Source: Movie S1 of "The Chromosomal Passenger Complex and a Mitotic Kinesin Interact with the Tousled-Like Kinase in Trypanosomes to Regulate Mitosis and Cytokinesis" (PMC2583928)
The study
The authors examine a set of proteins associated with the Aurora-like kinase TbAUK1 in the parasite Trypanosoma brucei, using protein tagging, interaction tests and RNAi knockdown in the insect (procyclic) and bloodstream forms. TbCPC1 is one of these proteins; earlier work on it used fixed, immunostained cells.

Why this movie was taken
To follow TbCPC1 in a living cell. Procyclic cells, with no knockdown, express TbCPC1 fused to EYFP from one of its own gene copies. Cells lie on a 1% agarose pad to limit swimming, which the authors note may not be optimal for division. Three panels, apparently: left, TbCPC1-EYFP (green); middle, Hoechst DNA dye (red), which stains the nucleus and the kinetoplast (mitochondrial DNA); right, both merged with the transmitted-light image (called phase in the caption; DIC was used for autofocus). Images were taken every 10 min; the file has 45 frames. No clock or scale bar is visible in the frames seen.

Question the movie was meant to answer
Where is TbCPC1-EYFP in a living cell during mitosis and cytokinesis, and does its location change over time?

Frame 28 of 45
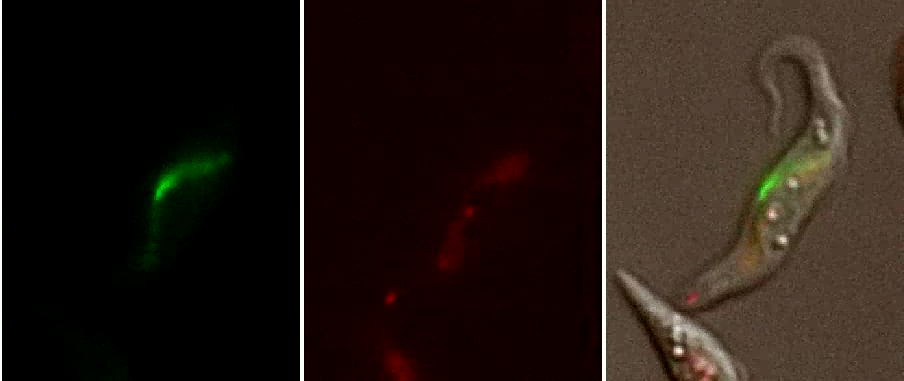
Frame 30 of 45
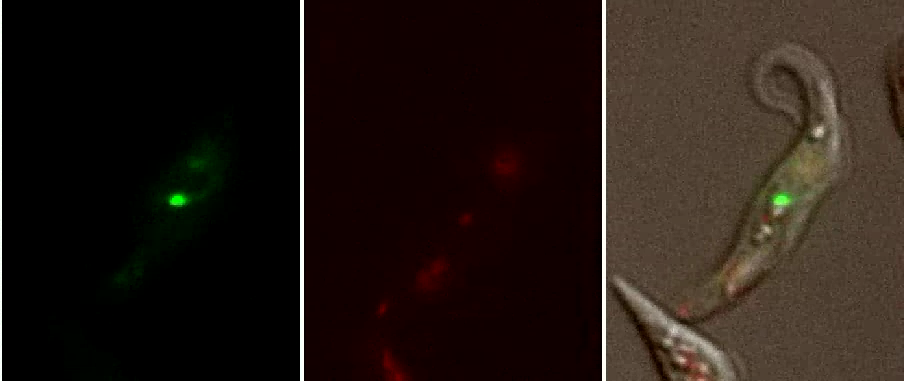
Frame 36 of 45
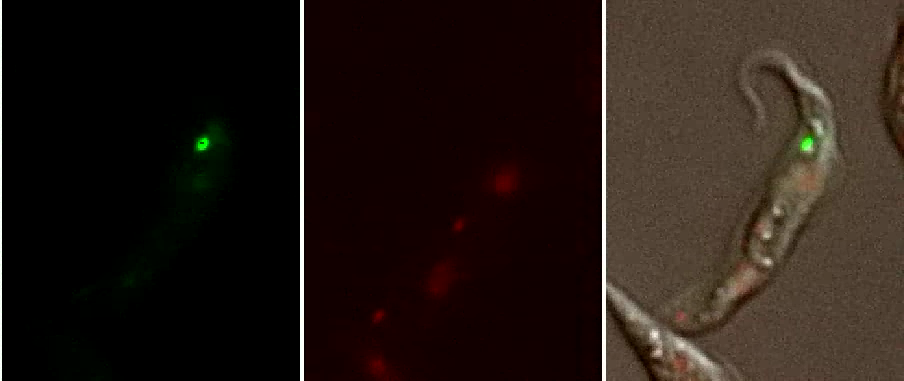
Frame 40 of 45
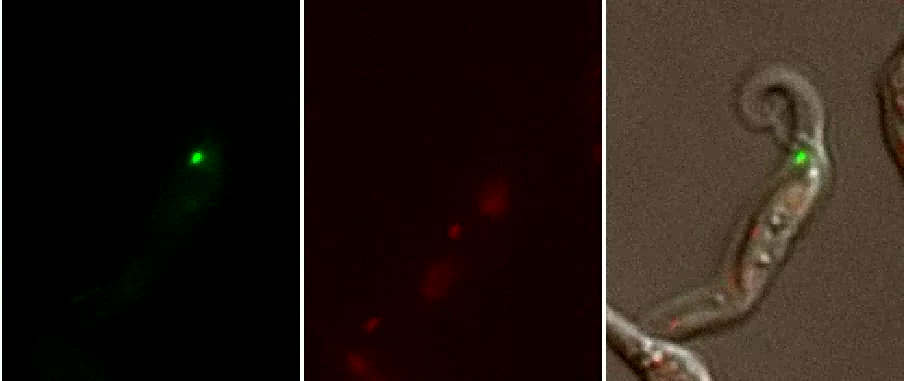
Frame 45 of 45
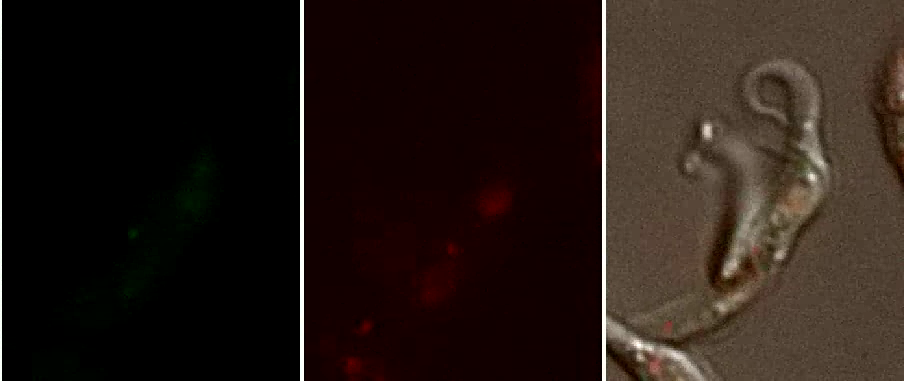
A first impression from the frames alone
The TbCPC1 focus appears to split at the start of its return, leaving a stationary fraction behind. Between frames 40 and 41 the bright focus is replaced by a much dimmer spot displaced to the cell edge, plus a faint broad patch close to where the focus had been. The patch stays there through frame 43 while the small spot keeps moving posteriorly. This looks less like one body sliding back than a partition into an anchored and a mobile pool, with much signal lost. The tracked object before and after the jump may not even be the same structure: the old focus could disperse while another assembles on the cleavage path. Ten-minute sampling cannot separate these.

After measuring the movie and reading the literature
Faint front patch probably predates the jump
In one dividing trypanosome a bright division-protein spot loses about two thirds of its light as it starts back along the cell, but the faint patch seen at the front afterwards was probably there already, because a similar patch stood there before the bright spot arrived and the light beside the spot just before the jump matches it.

In this one procyclic trypanosome, TbCPC1-EYFP gathers at the spindle midzone, goes to the anterior end, and then a smaller spot travels back along the cell edge. The first reader suggested that the focus splits at the start of the return and leaves an anchored fraction behind. The decisive tests (faster imaging, separate z-planes, photoconversion, an attachment-zone marker) cannot be run here, and there is one event in one cell.

The jump and dimming are seen (1 of 1). Between frames 40 and 41 the spot shifts about 27 native pixels, and its flux falls from 6770 to 2481, or 9591 to 3242 in a wider aperture. The spot stays narrow, and the nuclear green and DNA signals are steady, so defocus, bleaching or an exposure step is unlikely.

The split is not supported. A separate anterior patch is visible in 3 of 3 frames 33-35, while the focus is still at mid-cell. With the focus nearby it shows as a shoulder in 2 of 5 frames, 36 and 40. Its site reads 38.1 grey levels in frame 40 and 37.6 in frame 41, and mirror-subtracted sums are 1798 and 1901. So the patch was probably present, in the glare, before the jump.

Several measurements count against that reading. At the patch's distance, focus halos without a patch are nearly as bright (35-45 against 44.5). Elongated foci in frames 37-39 leave mirror residuals of similar size, and in frames 37 and 39 the focus hides the expected site. The frame 40 case therefore rests mainly on a broad shoulder at 7-10 pixels, brighter than in frames 33-34, and on its position. The patch also shifts relative to the nucleus and is about 40% brighter in frame 41 than in 35, so slow deposition while the focus sat there remains possible.

I put the patch predating the jump at about 0.85. That it is TbCPC1 at the new attachment-zone tip is inference. The signal lost from the focus does not reappear in the rest of the imaged cell, but dispersal, degradation and loss out of focus are untested.

Figure 1 of the source paper prints the drop, with the dim spot marked and the patch unmarked; the text describes only a migration. Figures 3, 4 and 5 do not show the return. The nearest known result, PMC2734176, already reports a portion of this fusion at the anterior end before the whole spot follows, and a sliding return. Later papers place the complex at the new attachment-zone tip from late anaphase. What is left as new is a measured two-thirds loss at the start of the return, once.

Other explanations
1. A fraction split off at the jump (first reader). Needs a new or clearly brighter patch in frame 41. Site readings and sums barely change (38.1 -> 37.6; 1798 -> 1901) and the rest of the cell does not gain. Weakened, not excluded, because focus halo could supply part of the frame 40 signal. About 0.12. 2. Slow deposition while the focus sat there (frames 36-40), adding to an earlier patch: fits the 40% growth. About 0.4; compatible with the best explanation and a weak form of the first reader's two pools. 3. The old focus disperses and another assembles on the cleavage path: not separable at 10 min. The 1-2 min movie is described as a slide (text only, movie not viewed). About 0.2. 4. Defocus, bleaching or exposure step makes the drop: opposed by narrow spot and steady nuclear and DNA signals. About 0.05-0.1, as a small body can shift axially on its own. 5. Patch is autofluorescence or out-of-focus cell body: it appears from about frame 33 and fades after 41, but there is no untagged control. About 0.15.

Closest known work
Nearest: PMC2734176 (opened). Same TbCPC1-EYFP in procyclic cells at 1-2 min: a portion of the spot appears at the anterior end at 20 min, the entire spot follows within 56 min, and a slide back occurs from 104 to 140 min; telophase cells are partly mid-dorsal, partly anterior. Same: an anterior fraction precedes the focus. Left as new: only the measured loss at the start of the return and a faint anterior residue after it, in one cell; the passages read do not address them, and its Video S1 could not be viewed here. PMC2396291 (opened): a portion of the complex on the dorsal side already in anaphase B. PMC9532997 (opened): TbAUK1 at central spindle and new FAZ tip in anaphase, at the furrow in cytokinesis. PMC10987093 (opened): an additional CPC population at the new FAZ tip from late anaphase. PMC9044925 (opened): background on FAZ tip and furrow regulators. PMC9117871 (abstract only): KLIF at the ingressing furrow.

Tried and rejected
Two-component fits (focus plus patch) in frames 36-40: rejected, because the same fit puts a broad patch on the focus itself in control frames 33-34. Single-site brightness and the 6 px ring test: not decisive, since control halos reach 35-45 against 44.5 in frame 40. Mirror residuals as proof of continuity through frames 37-39: rejected, because focus elongation gives the same and frame 35's 60.0 is a centring error. Exact signal budgets: rejected beyond lower bounds, as the compressed display clips at both ends.

